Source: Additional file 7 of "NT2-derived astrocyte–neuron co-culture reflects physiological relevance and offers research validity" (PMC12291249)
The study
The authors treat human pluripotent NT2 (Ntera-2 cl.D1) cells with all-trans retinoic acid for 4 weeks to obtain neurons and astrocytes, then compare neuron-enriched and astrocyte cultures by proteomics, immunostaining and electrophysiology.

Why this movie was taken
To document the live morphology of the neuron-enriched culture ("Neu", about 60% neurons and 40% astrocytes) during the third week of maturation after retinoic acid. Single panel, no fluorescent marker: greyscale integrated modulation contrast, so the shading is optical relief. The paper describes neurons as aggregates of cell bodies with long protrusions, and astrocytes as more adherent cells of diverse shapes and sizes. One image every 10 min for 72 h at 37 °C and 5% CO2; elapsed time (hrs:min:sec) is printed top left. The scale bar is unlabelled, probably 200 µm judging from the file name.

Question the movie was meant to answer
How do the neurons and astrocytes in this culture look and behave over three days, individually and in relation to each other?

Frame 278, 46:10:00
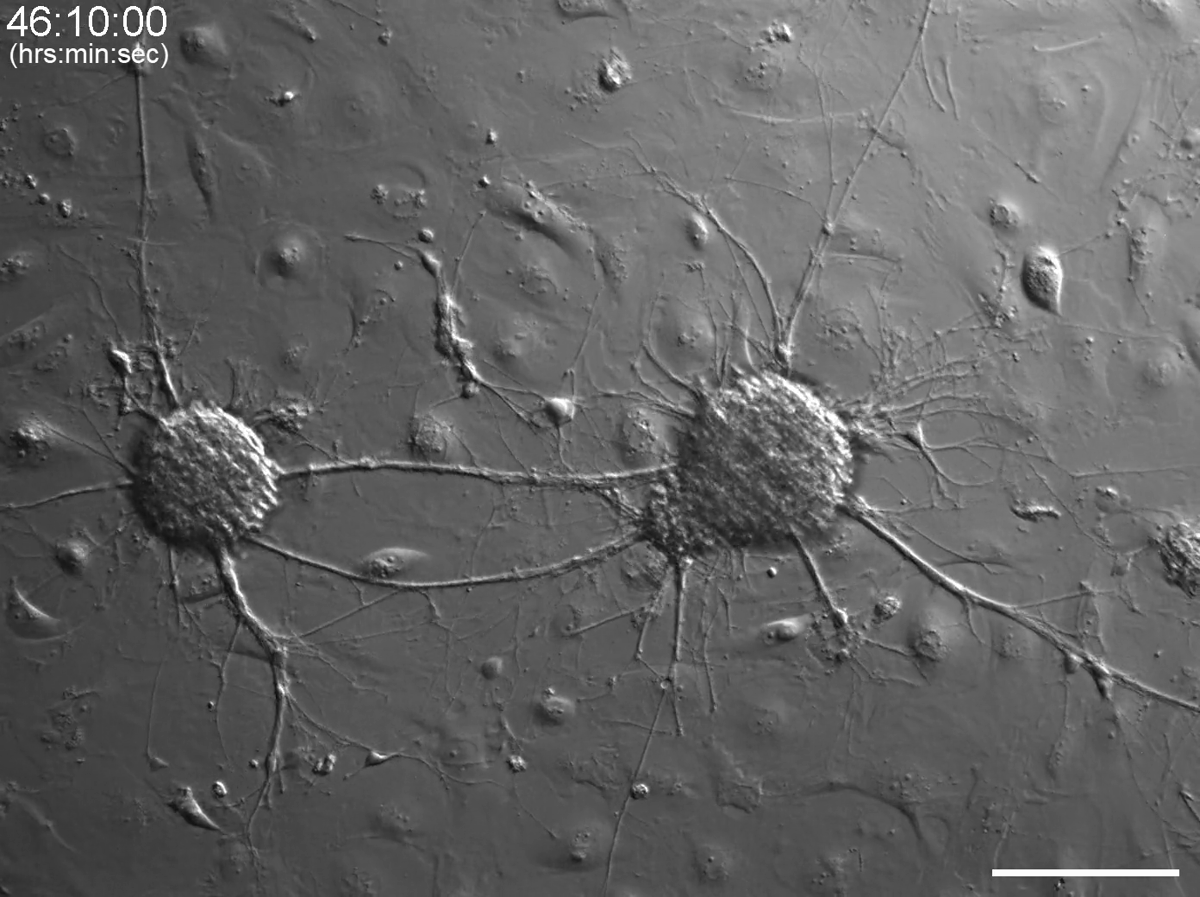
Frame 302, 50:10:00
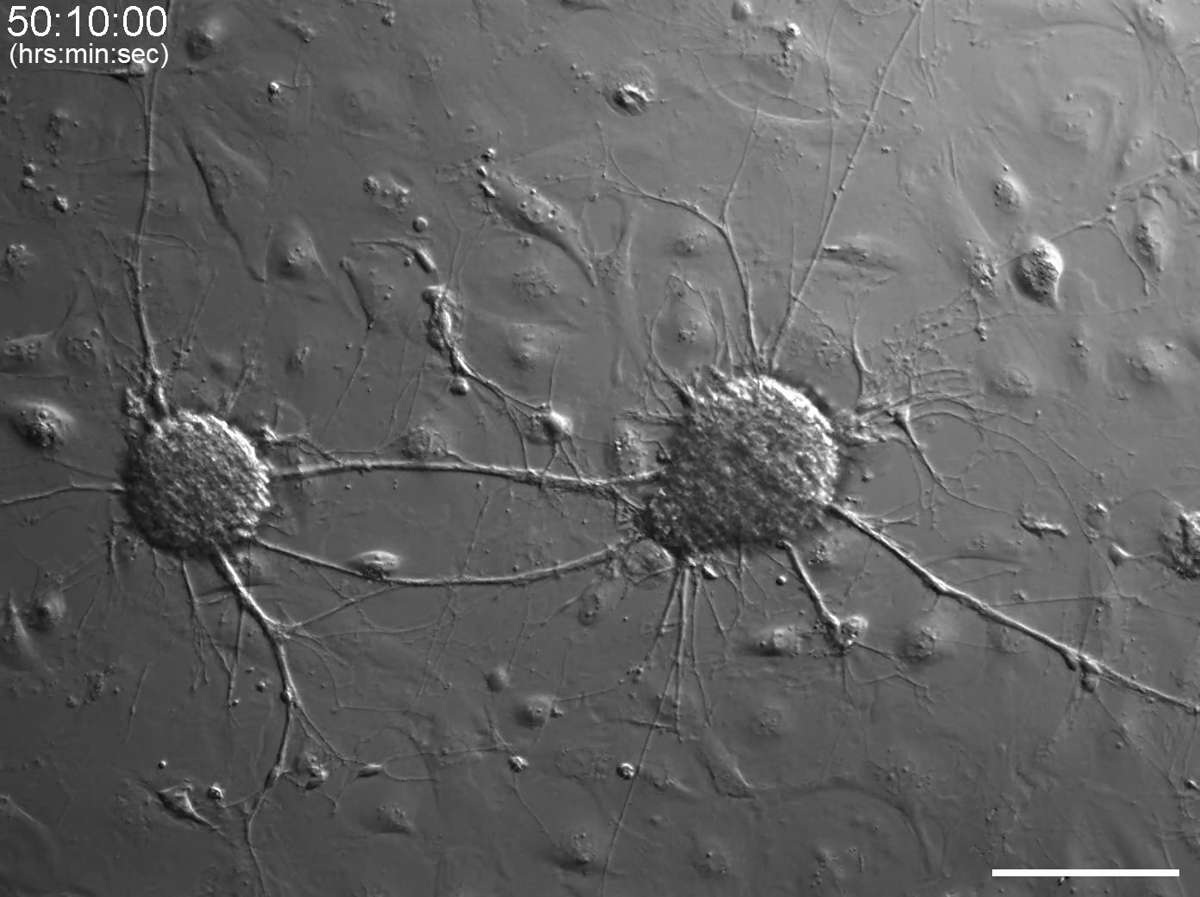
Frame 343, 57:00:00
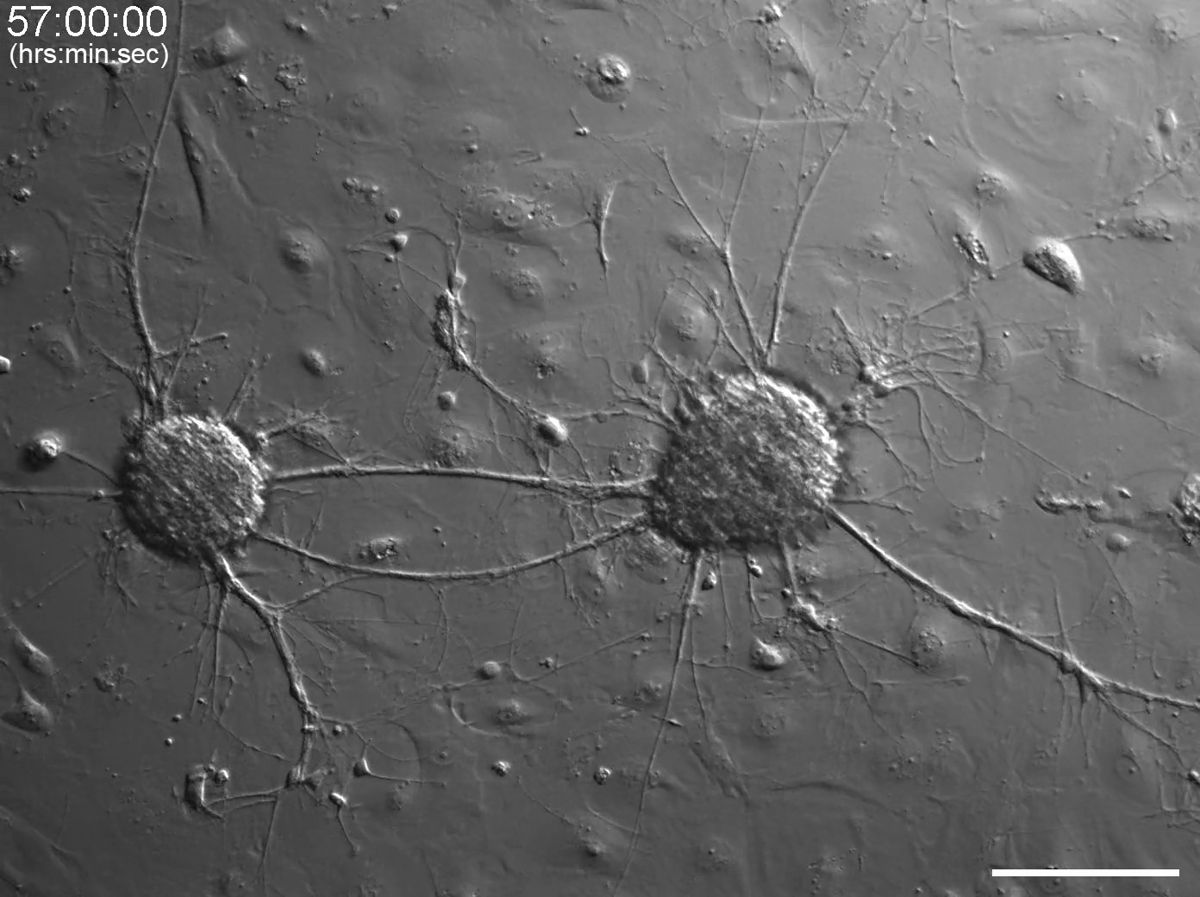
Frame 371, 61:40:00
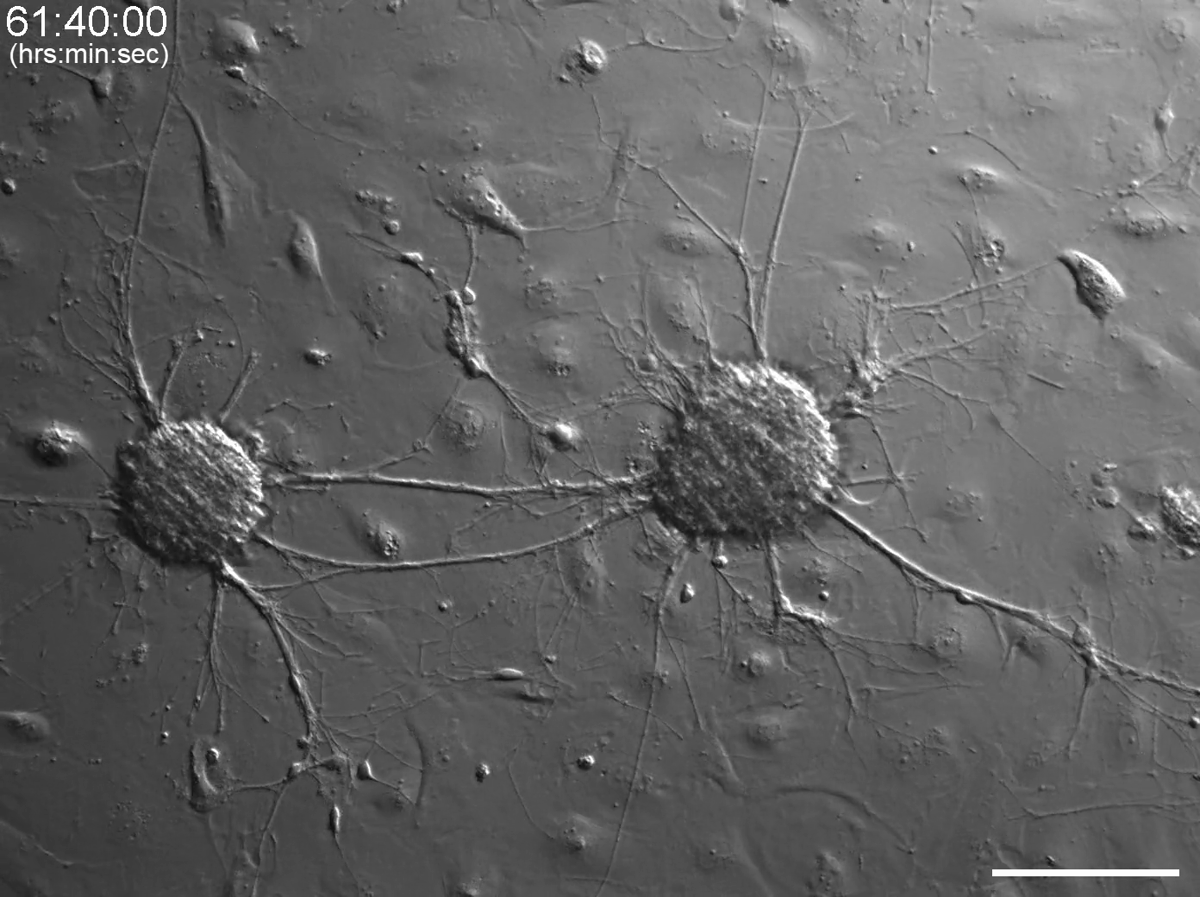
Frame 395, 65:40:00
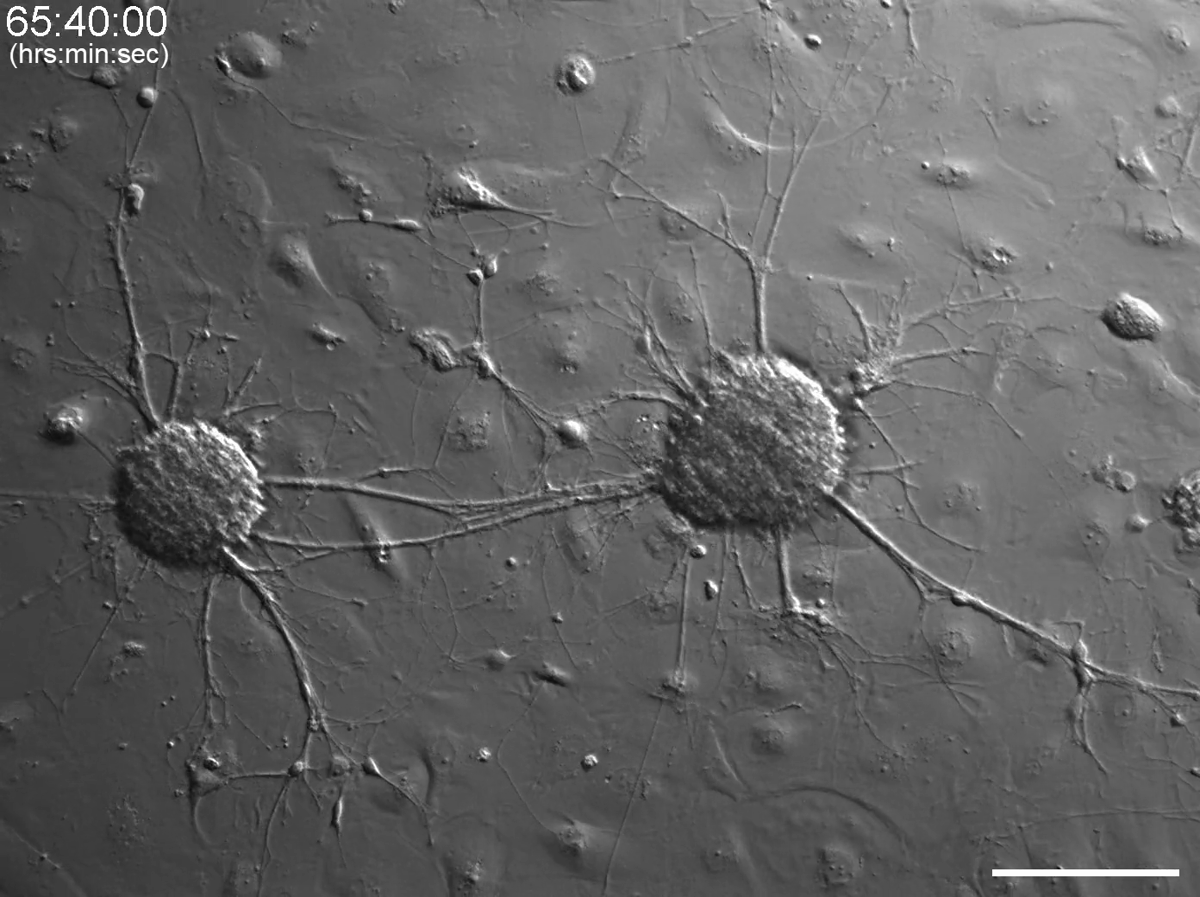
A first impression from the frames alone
A flat cell becomes a transverse strut between the two cables as they zipper. Seen: the presumed astrocyte between the cables is oval at 43:00 and elongated along the lower cable at about 46-60 h. From about 63:40 to 72:00 it is a narrow spindle across the gap, its ends at or close to both cables. Over the same hours the lower cable loses its deep curve and zippers to the main cable from the fused-pair end, while the cables stay apart where the cell sits. The notes do not follow this cell after 46:10. Inference: a contractile cell gripping both cables could have drawn the lower one upward and started the zipper, or could now act as a spacer that stops it. Either way a flat cell would be setting neurite wiring mechanically. Alternatives: the cell was stretched passively, or lies beneath both cables and only overlaps them in projection.

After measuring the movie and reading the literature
Nerve cables sweep over a flat cell
Two nerve-fibre cables between neuron clusters close together like a zip and one slides across a nearby flat cell, which in this single event changes shape only after the closing has sped up, so it does not look like a strut that pulls or props them.

First, what could not be tested: depth, contact, force and cell identity are invisible in this unmarked movie, and 0 of 2 other movies has paired cables. Everything below is one cell and one pair of cables.

Neurons here gather into balls joined by thick neurite bundles, above flat, presumed astrocytic cells. The first reader saw a flat cell turn crosswise between two bundles while they closed, and proposed that it pulls them together or props them apart.

The turn is real. The cell lies along the lower cable, becomes compact, then lengthens into an oblique spindle at about frames 368-370, by eye and by automatic outline. The zip-like closing from the right is real too. But the cell does not span the gap as a strut: its lower tip lies about 30-40 pixels beyond the lower cable, and its upper tip falls short of the upper one for most of the time.

Timing argues against pulling. The gap had been narrowing since at least frame 222. It speeds up at frames 356-363 at 5 of 5 positions, before the turn, and the lower cable changes pace last at the cell. Between frames 366 and 408 the cable rises 27 pixels while the cell body moves 6 or less upward by an independent tracker.

Spacing argues against propping. At frames 408-418 the gap is much the same 45 pixels to either side of the cell, and the main bend sits 50-60 pixels to its right, where side neurites leave the cable. At 1 of 1 other flat cell the same cable passed off without a visible bend.

Some measurements speak for an effect of the cell. Small bends of 4-10 degrees occur at it at first crossing and at the end, within the noise of the method. From frame 409 the cable sinks back onto the cell by about 11 pixels, though it also sinks by 6-7 pixels on both sides. Slight drag therefore remains possible.

The best account is a bystander beneath two bundles that lose slack and adhere. The cause itself is untested. Zippering set by axon tension and adhesion is known from mouse olfactory cultures (PMC5478281); only the setting is new here. The source paper says astrocytes take part in sphere formation, and the figures and supplement pages that I viewed show bundles only as stills. That a nearing cable prompted the cell to elongate is open, on one cell.

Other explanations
(a) The cell pulls the lower cable up: about 2%. For: turn and acceleration lie within 1-2 h. Against: closing comes first, the cable's break is latest at the cell, the cable overshoots the granules, the cell's tip lies beyond the cable. (b) The cell is a spacer that stops the zip: about 8%. For: the gap at the cell stays 52-62 px and even widens late, and the cable returns to the granules. Against: similar gap from x=340 to 430, the drop is shared at x=310 and 430, and the main bend is 50-60 px away. (c) Local drag by the cell as the cable passes: about 15%, compatible with the main reading. For: later break at the cell, small bends. Against: similar bends at x=360 and 420, noisy measure. (d) The approaching cable triggers the elongation: about 20%, compatible. For: timing. Against: one cell, which had changed shape several times before; 1 of 1 other crossed cell showed no such turn by eye. (e) Passive stretching between the cables: about 3%; the gap shrank while the cell lengthened.

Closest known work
PMC5478281 (opened, passages): spontaneous zippering and unzippering of axons from mouse olfactory explants, set by shaft adhesion against tension, with zippers that advance and stop; explant movement alters the network. Same: closing from a fork, then arrest. Differs: thin mouse axons, mostly fast; here thick human NT2 bundles over hours above flat cells. What is left as new is only the setting, one example. PMC4699001 (not opened; opening): axon zippering in the same explant type. PMC3342170 (not opened): signalling in NT2 neurons and astrocytes. Searches for glia moving neurites and for cells crossing fibres returned no match in titles and openings; that is not proof of absence.

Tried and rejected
Automatic cable trace captured by the cell before frame 315 and by the upper cable late; redone with slope limits and hand guides. Fork position (546-590) too noisy. Aggregate segmentation gave unstable areas. Upper-cable breakpoints ill-determined. Automatic cell outline unusable after about frame 380, and local bend noisy at the second cell.

